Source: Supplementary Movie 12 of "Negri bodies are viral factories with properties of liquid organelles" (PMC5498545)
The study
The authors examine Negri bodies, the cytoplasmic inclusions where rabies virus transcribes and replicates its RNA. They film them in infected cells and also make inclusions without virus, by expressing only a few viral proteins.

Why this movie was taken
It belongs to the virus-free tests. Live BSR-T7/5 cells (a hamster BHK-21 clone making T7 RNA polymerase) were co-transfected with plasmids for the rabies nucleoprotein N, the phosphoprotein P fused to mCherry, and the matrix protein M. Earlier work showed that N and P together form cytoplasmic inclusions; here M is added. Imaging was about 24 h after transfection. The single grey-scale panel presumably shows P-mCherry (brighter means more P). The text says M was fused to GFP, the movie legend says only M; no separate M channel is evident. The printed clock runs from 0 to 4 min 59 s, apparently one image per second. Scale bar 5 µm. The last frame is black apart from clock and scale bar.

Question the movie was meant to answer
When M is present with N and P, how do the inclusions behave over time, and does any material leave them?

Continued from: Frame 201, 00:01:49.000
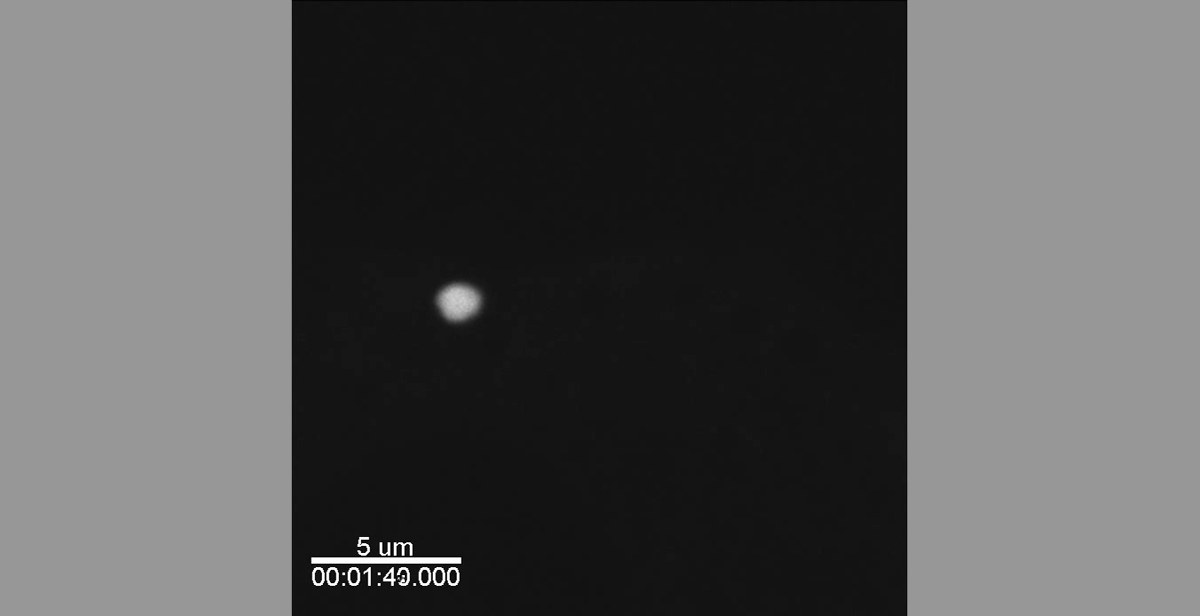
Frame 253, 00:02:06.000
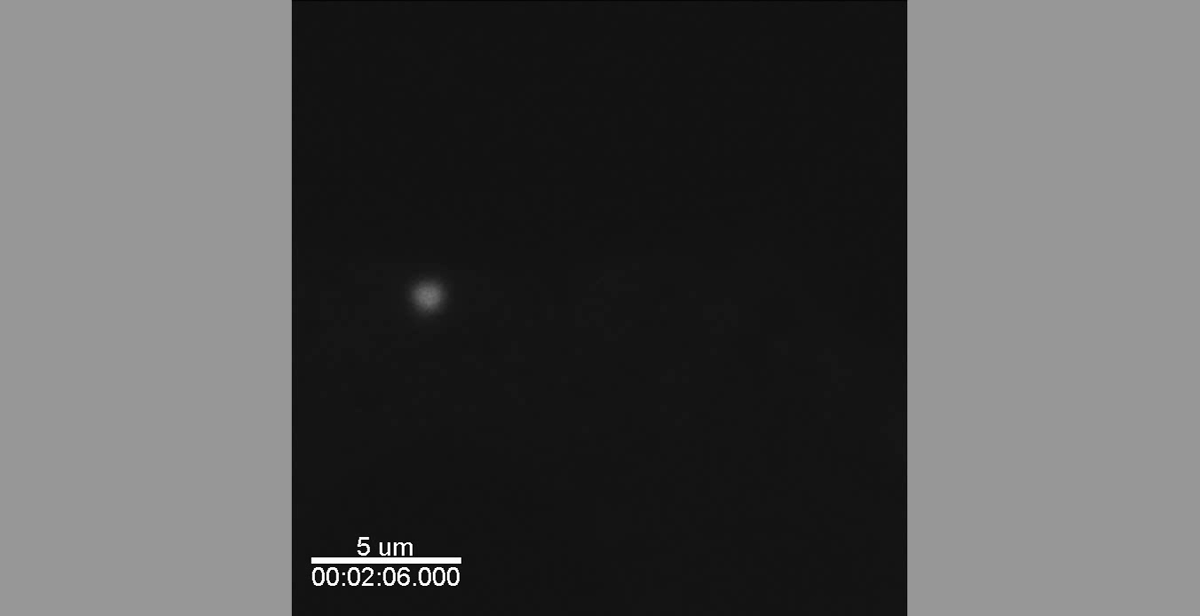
The inclusion rounds up while nearly still, then is probably carried out of the focal plane by a renewed pull or push. From about 100 to 113 s it wanders by no more than 0.3-0.4 µm at a time, and its broad, slightly angular outline becomes almost circular, again fitting surface tension acting on soft N-P material. It then moves about 0.8 µm by 118 s and roughly another 0.6-0.7 µm by 126 s, suggesting an intermittent motor, cytoskeletal or organelle-driven force.

P-mCherry signal drops sharply during that first step, is weakest at 122 s and recovers slightly by 126 s. This timing suits vertical movement accompanying the sideways run better than bleaching or dissolution, and the smaller, blurred profile could be the droplet's edge rather than real shrinkage. The brief haze on its trailing side stays attached and is probably defocus or tilt. No separate P-mCherry particle appears, though faint release would be hard to detect now.

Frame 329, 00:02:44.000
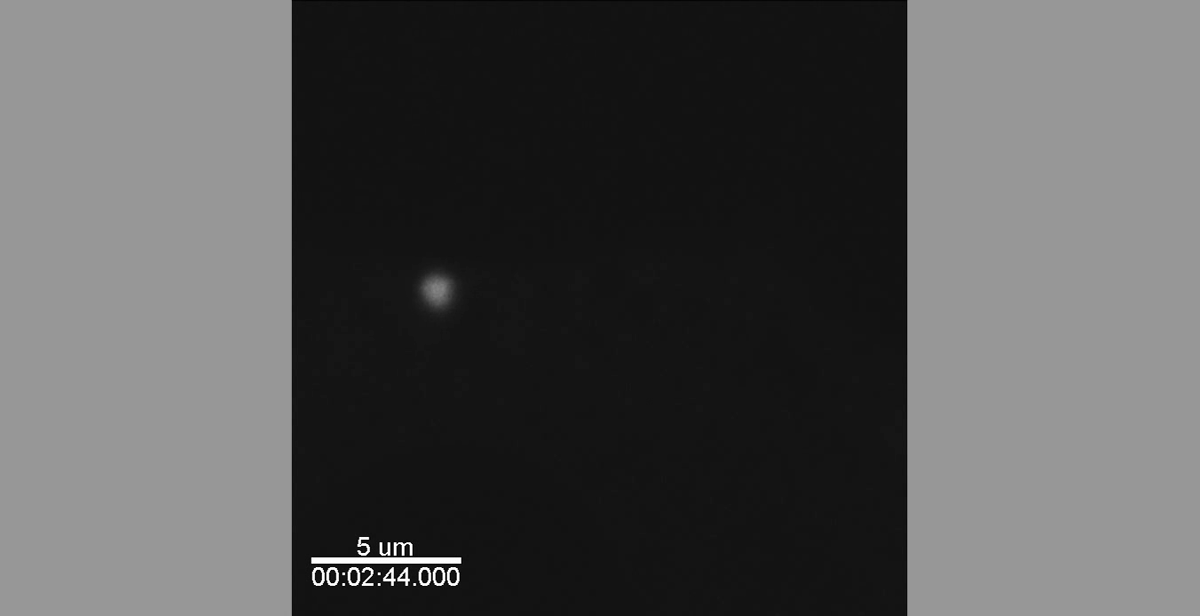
The inclusion comes back toward the focal plane unsteadily and moves only locally, as a soft N-P body would if held loosely and nudged by its surroundings. P-mCherry signal bottoms out at 134 s, at about a fifth of its in-focus level and with a blurred edge. It climbs to a peak near 150 s, halves within about 3 s, and has recovered by 162 s before slipping slightly again. Repeated rises argue against dissolution or bleaching as the main cause of fading, and against real shrinkage.

The inclusion mostly shifts by 0.1-0.3 µm per second without lasting progress. Its clearest excursion is about 0.45 µm between 152 and 158 s and a similar distance back by 164 s, suggesting brief pulls or pushes rather than sustained transport.

The body is drawn out to about 1.4 times longer than wide at 151 s and is still oval at 152 s. By 158 s it is only slightly elongated, along an axis turned by roughly 60°, and it is nearly round by 163 s. Such recovery suits a liquid under changing squeeze; tumbling remains possible, and the outline of a partly defocused body is less certain. No P-mCherry particle visibly separates, though faint release would be hard to detect during the deepest fading.

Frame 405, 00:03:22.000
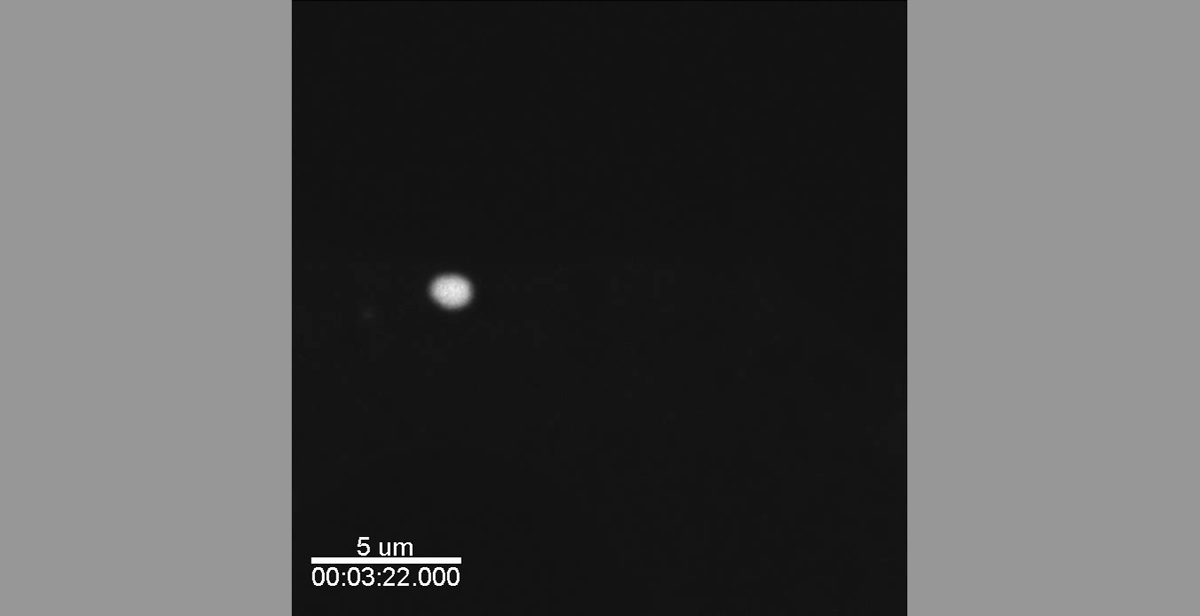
The inclusion is probably squeezed around an unlabelled neighbour, then springs back, which supports a soft N-P body. After resting until 174 s it jumps about 0.7 µm in a single second, its fastest movement so far, and by 176 s is a blunt triangle with a notched side. From 178 s it narrows and dims; at 183 s one flank is deeply concave, and at 184 s the signal forms a crescent with a hazy, still attached rim around a small dark pocket. Surface tension alone would not hollow a droplet, so an organelle or vesicle pressing in is likely, though a tilted, partly out-of-focus body could add to the effect. By 190 s the hollow has gone and the outline is nearly circular as the inclusion moves back. It is drawn out once more at 194 s and ends as a smooth oval about 1.25 times longer than wide. P-mCherry signal is then strong again, so the crescent was not lasting loss of material.

A very small P-mCherry body appears at 172 s, already more than 4 µm from the inclusion, and can be followed until it fades about 177 s. A similar one is about 3 µm away at 202 s. Persistence over several seconds makes noise unlikely. Neither is seen detaching, so a small separate condensate entering focus is the likelier reading, although unseen earlier release is possible.

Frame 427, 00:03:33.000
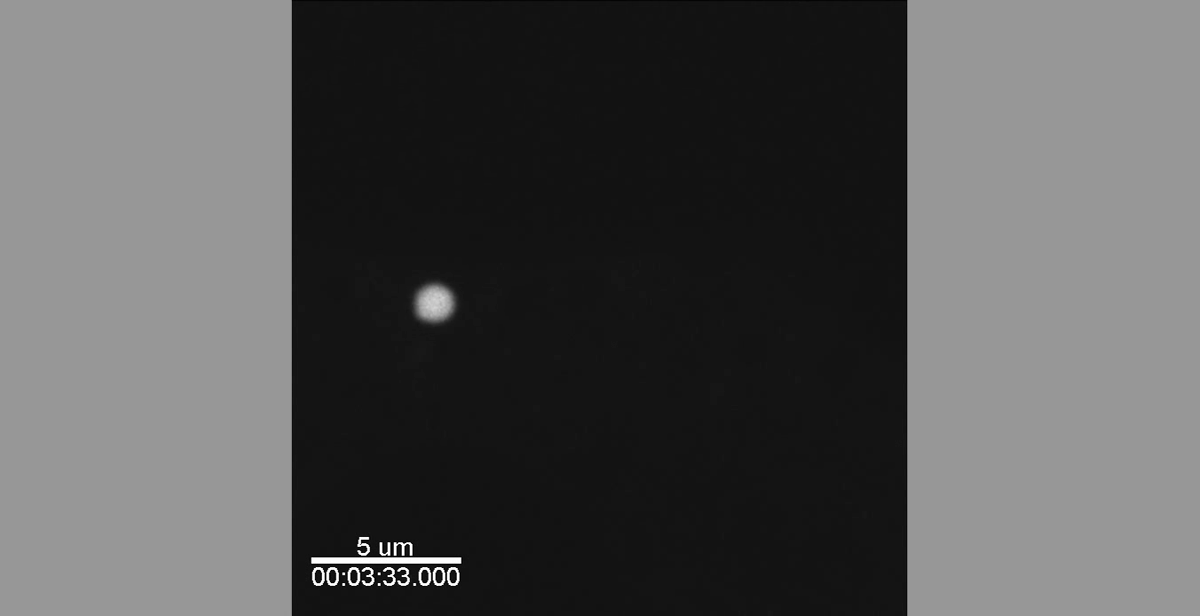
The inclusion still relaxes toward a sphere while being nudged about, and a very small P-mCherry body shares its cytoplasm without having visibly come from it. The faint spot noted at 202 s is followed through 205 s, glimpsed at 207 s and followed again from 209 to 212 s, so it is a real particle moving in and out of focus. Its separation from the inclusion goes from about 2.9 to 2.2 µm, out to 3.4 µm at 209 s and in to 2.1 µm by 212 s. That is wandering, not steady departure or steady approach. It is probably a tiny separate N-P condensate or particle, although earlier release cannot be excluded.

From 202 to 204 s both bodies shift roughly 0.5 µm the same way, suggesting shared cytoplasmic movement; afterwards they move differently, so local forces also act. The inclusion makes its fastest step of this interval, over 0.4 µm, between 212 and 213 s. Its oval shortens by 206 s, is nearly round by 209 s, lengthens again obliquely by 211 s and is almost circular at 213 s. That quick recovery fits a liquid body, though tumbling remains possible. No material visibly detaches.

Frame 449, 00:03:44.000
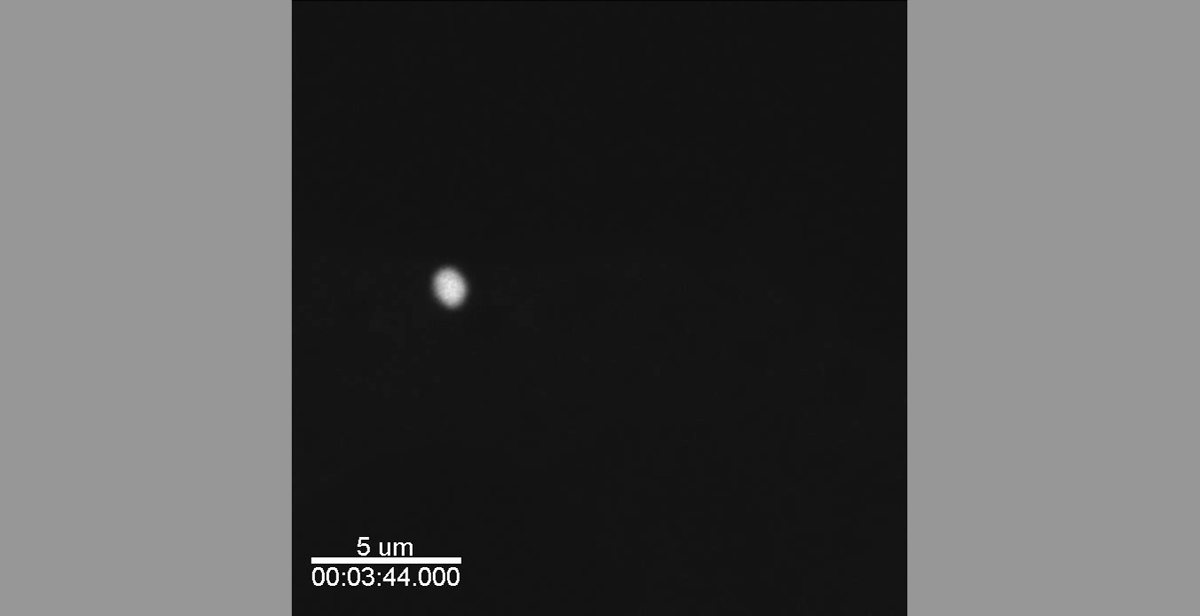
The inclusion is squeezed from one side and stretched without breaking, while a tiny P-mCherry body comes alongside it and parts again. From near-round at 213-215 s the inclusion becomes slightly oval, is notched on one flank by 218-219 s, and at 220 s is a narrow pear about 1.5 times longer than wide with a shallow waist. By 222 s the notch has smoothed into an oval of about 1.4, which shortens to roughly 1.25 by 223-224 s. Local pressing by an unlabelled organelle or filament bundle is likely, though tilting could add to the change. Meanwhile it moves about 0.4 µm in 2 s, then creeps roughly 0.6 µm along its new long axis. P-mCherry signal rises as the profile narrows, so loss of P is unlikely. The waist does not become fission.

The tiny body fades below the inclusion at 213-214 s and is lost for about 4 s. At 219-220 s a spot lies about 1.1 µm from the inclusion's centre, just off its edge and on the flank away from the notch. By 222-223 s a fainter spot is about 2 µm away. This is the closest thing to material leaving, but no tail or bud is drawn out. Because a similar body was already free in the cytoplasm, a close pass without fusion is likelier than fresh release; the gap in tracking keeps release possible.

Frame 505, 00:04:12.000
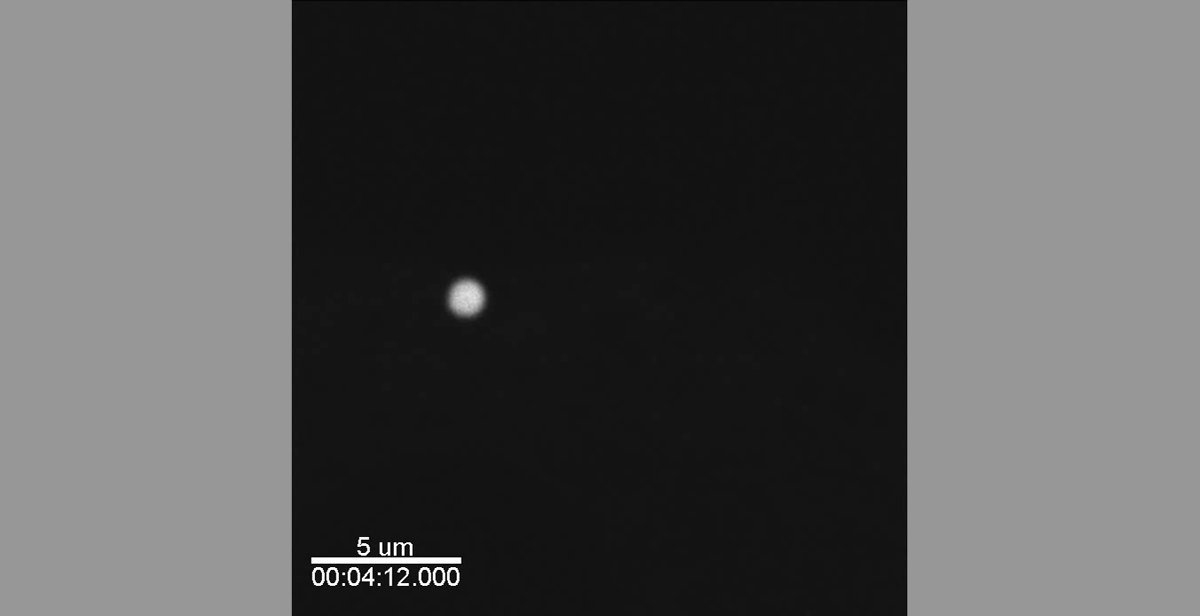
The inclusion settles back into a sphere while held almost in place, as soft N-P material would once external squeezing eases. The route is not smooth: the oval at 224 s shortens by 225 s, is drawn out again to almost 1.4 times longer than wide at 230 s, fills out by 235 s and is elongated once more, to about 1.25, at 238-239 s. Its long axis turns by roughly 60-70° before 232 s. This gradual turning gives tumbling of an oval body more weight here than in earlier intervals, though a squeeze from a new direction would look similar. The inclusion is still oval at 242 s, slightly angular near 248 s and nearly circular by 252 s. It shifts mostly by 0.1-0.2 µm per second, with a slow drift of about 0.5 µm after 242 s.

A tiny P-mCherry body, probably the one seen earlier, is visible again at 225 s and through much of 230-251 s. It wanders between about 2.5 and 3.5 µm from the inclusion, coming in by 238 s and moving out from 2.5 to 3.5 µm over the last seconds before it fades. It starts that outward move well clear of the inclusion, so a small separate condensate remains likelier than fresh release. No material visibly detaches.

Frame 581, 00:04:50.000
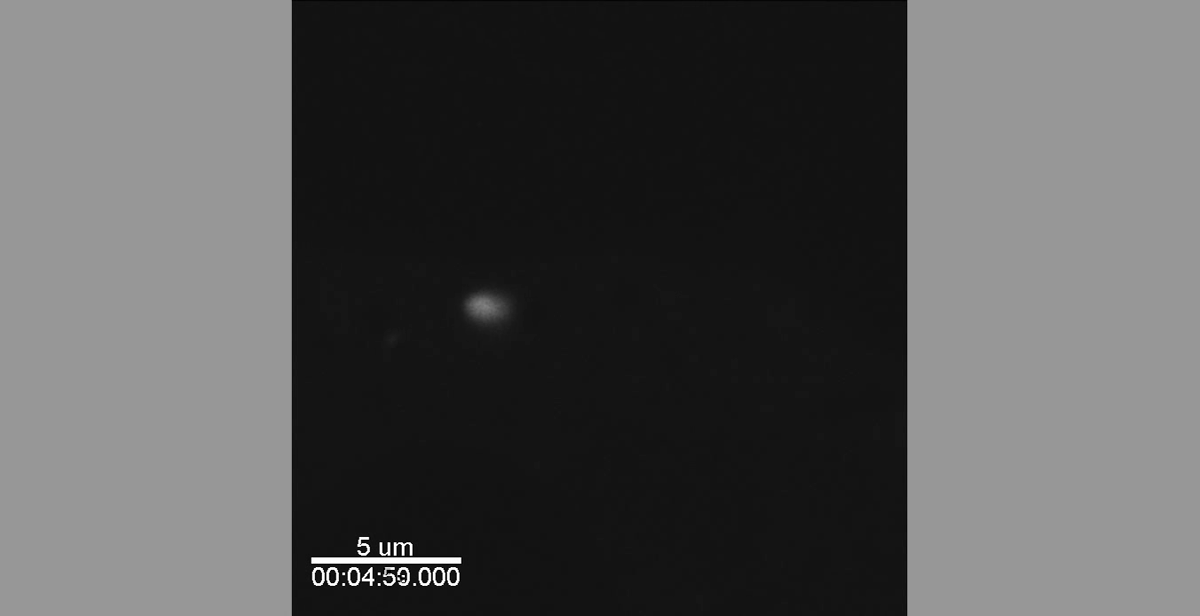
The inclusion is stretched hard as it is jostled, then probably tilts or sinks out of the focal plane. Near-round at 252-253 s, it is drawn out to about 1.5 times longer than wide at 255 s and partly shortens by 259 s. A flattened flank and blunt corner follow by 264 s, and at 267 s the body is about 1.6 times longer than wide, among its strongest elongations in the movie. It is compact again at 271 s and nearly round by 278 s, fitting soft N-P material recovering from a squeeze, although tumbling could look similar. It then moves about 0.9 µm between 278 and 286 s, consistent with another intermittent pull or push.

P-mCherry signal falls unevenly after 264 s, with partial recoveries at 269 and 276 s. A dim lobe appears on one flank around 270 s and again at 290 s, when the body is a weak oval. The lobe remains attached and probably marks a part lying out of focus. Earlier fading was reversible, making dissolution less likely, but the signal is still low at 290 s.

The tiny body is back from 268 s, about 3.7 µm away. It comes in to 1.9 µm by 276 s, goes out to about 4 µm by 286 s and is 3.3 µm away at 290 s. It never meets the inclusion here, so this is wandering rather than release. The inclusion visibly sheds no P-mCherry material.

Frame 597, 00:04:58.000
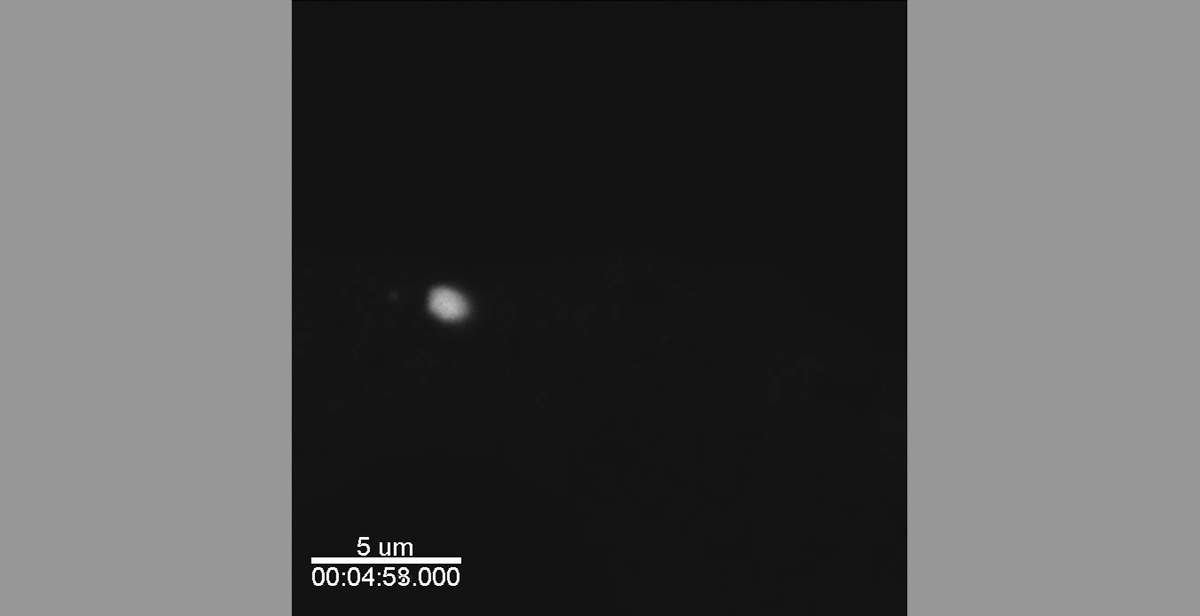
The inclusion returns to the focal plane, apparently with its contents intact: P-mCherry signal climbs, with one dip at 295 s, from 290 s to a strong, even level by 296 s, and the dim lobe on its trailing side disappears without detaching. This recovery makes dissolution or bleaching an unlikely main cause of the preceding fade.

The inclusion advances about 1.2 µm overall, with steps of roughly 0.5 µm over the first and last 2 s and slower creeping between, again suggesting intermittent cytoplasmic forces. From about 293 s it is an oval 1.2-1.3 times longer than wide, whose axis turns; tumbling may contribute.

The tiny P-mCherry body shifts across this path, and its separation falls from about 3.3 to 1.8 µm, the opposite of departure. It is more likely a separate condensate, though its origin remains unseen.

Over nearly five minutes with M plasmid added, the main inclusion stays cohesive, near its starting size, and deforms repeatedly. No P-mCherry material is clearly seen to leave it; small, P-poor or brief releases could be missed.

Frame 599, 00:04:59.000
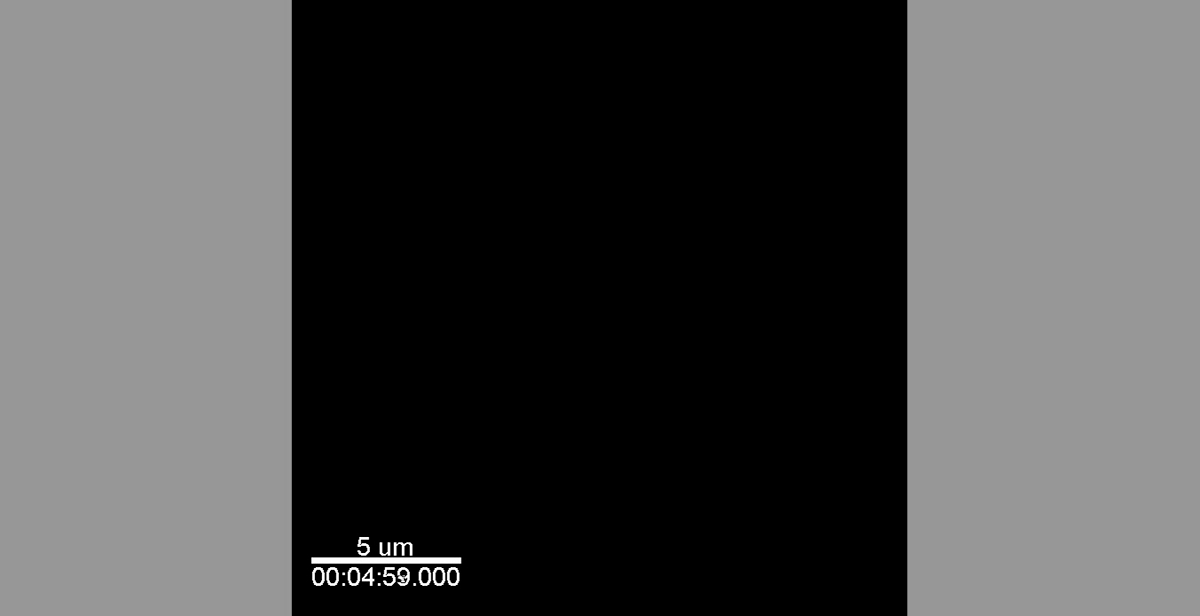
The N-P inclusion cannot be followed over this last second, because the frame is blank. Dissolution or loss of focus would spread or blur P-mCherry over seconds and leave the cell's faint background, but here the inclusion, the tiny spot and that background all vanish at once. The recording has simply run out of image, so the last evidence about the system is the compact, strongly labelled oval at 298 s.

That endpoint suggests that M, if this cell expressed it, was not enough to break up the inclusion or make it visibly shed P-mCherry material within five minutes. Release during infection may need something missing here, such as genuine genome-length nucleocapsids made by L, but that is a guess. M's presence in this cell is not shown, and a single main inclusion without an N-P control cannot settle its role.

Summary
Rabies N and P, made without virus, condense through many weak contacts into a compact cytoplasmic inclusion that deforms like a soft, probably liquid body. P-mCherry marks one main inclusion about 1.2-1.3 µm across; a dimmer one is lost at the field's edge by 39 s. The main inclusion is notched at 6 s, near-circular at 19 s, oval at 29-33 s and round by 40 s. It is a hollowed crescent at 183-184 s but nearly round at 190 s, pear-shaped at 220 s, and 1.6 times longer than wide at 267 s before rounding again by 278 s. It moves by pauses, reversals and steps of up to about 0.7 µm in one second (174-175 s), probably under cytoskeletal or organelle forces. P-mCherry fades around 44-61, 118-146 and 279-292 s, lowest at 59, 134 and 290 s, but recovers each time, so focus loss is likelier than dissolution. A tiny P-mCherry body wanders nearby from 172 s. The inclusion is intact at 298 s; the blank frame at 299 s carries no biology.

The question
The movie answers this partly. With M plasmid added, the N-P inclusion stays cohesive, mobile and deformable, and rounds up within seconds (17-19, 72-75, 184-190, 267-271 s). No P-mCherry material is clearly seen to detach: the knob at 6-7 s, the rim at 183-184 s and the lobe at 290 s all stay attached or are reabsorbed. The nearest candidate is the tiny body, which lies against the inclusion's edge at 219-220 s and is about 2 µm away by 222 s. It was already free before this, so a close pass is likelier than ejection, but it is lost for 4 s just before. In the companion movie of infected cells, by contrast, a tail is drawn out and pinches off as a particle within about a second; nothing like that appears here. That movie is shown with its inclusion saturated, so equally faint particles would be harder to see here. The companion N-P inclusion without M also wanders, deforms, fades and recovers without visible release, so these behaviours do not need M. M is not visible in this cell, and one inclusion per condition cannot isolate its effect.

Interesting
First, the inclusion is hollowed around a small dark pocket at 183-184 s and recovers within about 6 s. An organelle may press into a soft droplet. I am moderately confident of deformation, less of its cause, since tilting and defocus could contribute. Fluidity may also differ between components: in other work on N-P inclusions, bleached P-mCherry recovered but GFP-tagged N did not [PMC9767369]. Fast three-dimensional imaging with ER, mitochondrial and filament markers would test the cause.

Second, the inclusion alternates local wandering with short steps and reversals (9-10, 174-175, 212-213 s). Motors may pull it intermittently. P binds the dynein light chain LC8, but that contact is best supported as a regulator of viral primary transcription [PMC11750543], so motor involvement is a guess. Tracking with labelled microtubules, nocodazole or dynein inhibition would test it.

Third, the tiny P-mCherry body appears more than 4 µm away, wanders in and out of focus, passes the inclusion's edge without visible fusion, and is about 1.8 µm away at the end. It may be a small condensate or N-RNA particle; in infected cells, nucleocapsids leave Negri bodies and travel along microtubules [PMC9767369]. That it is real is well supported, its identity is not, and it may be more than one particle. Sensitive volumetric tracking, photoconvertible P and correlative electron microscopy could reveal its origin and structure.

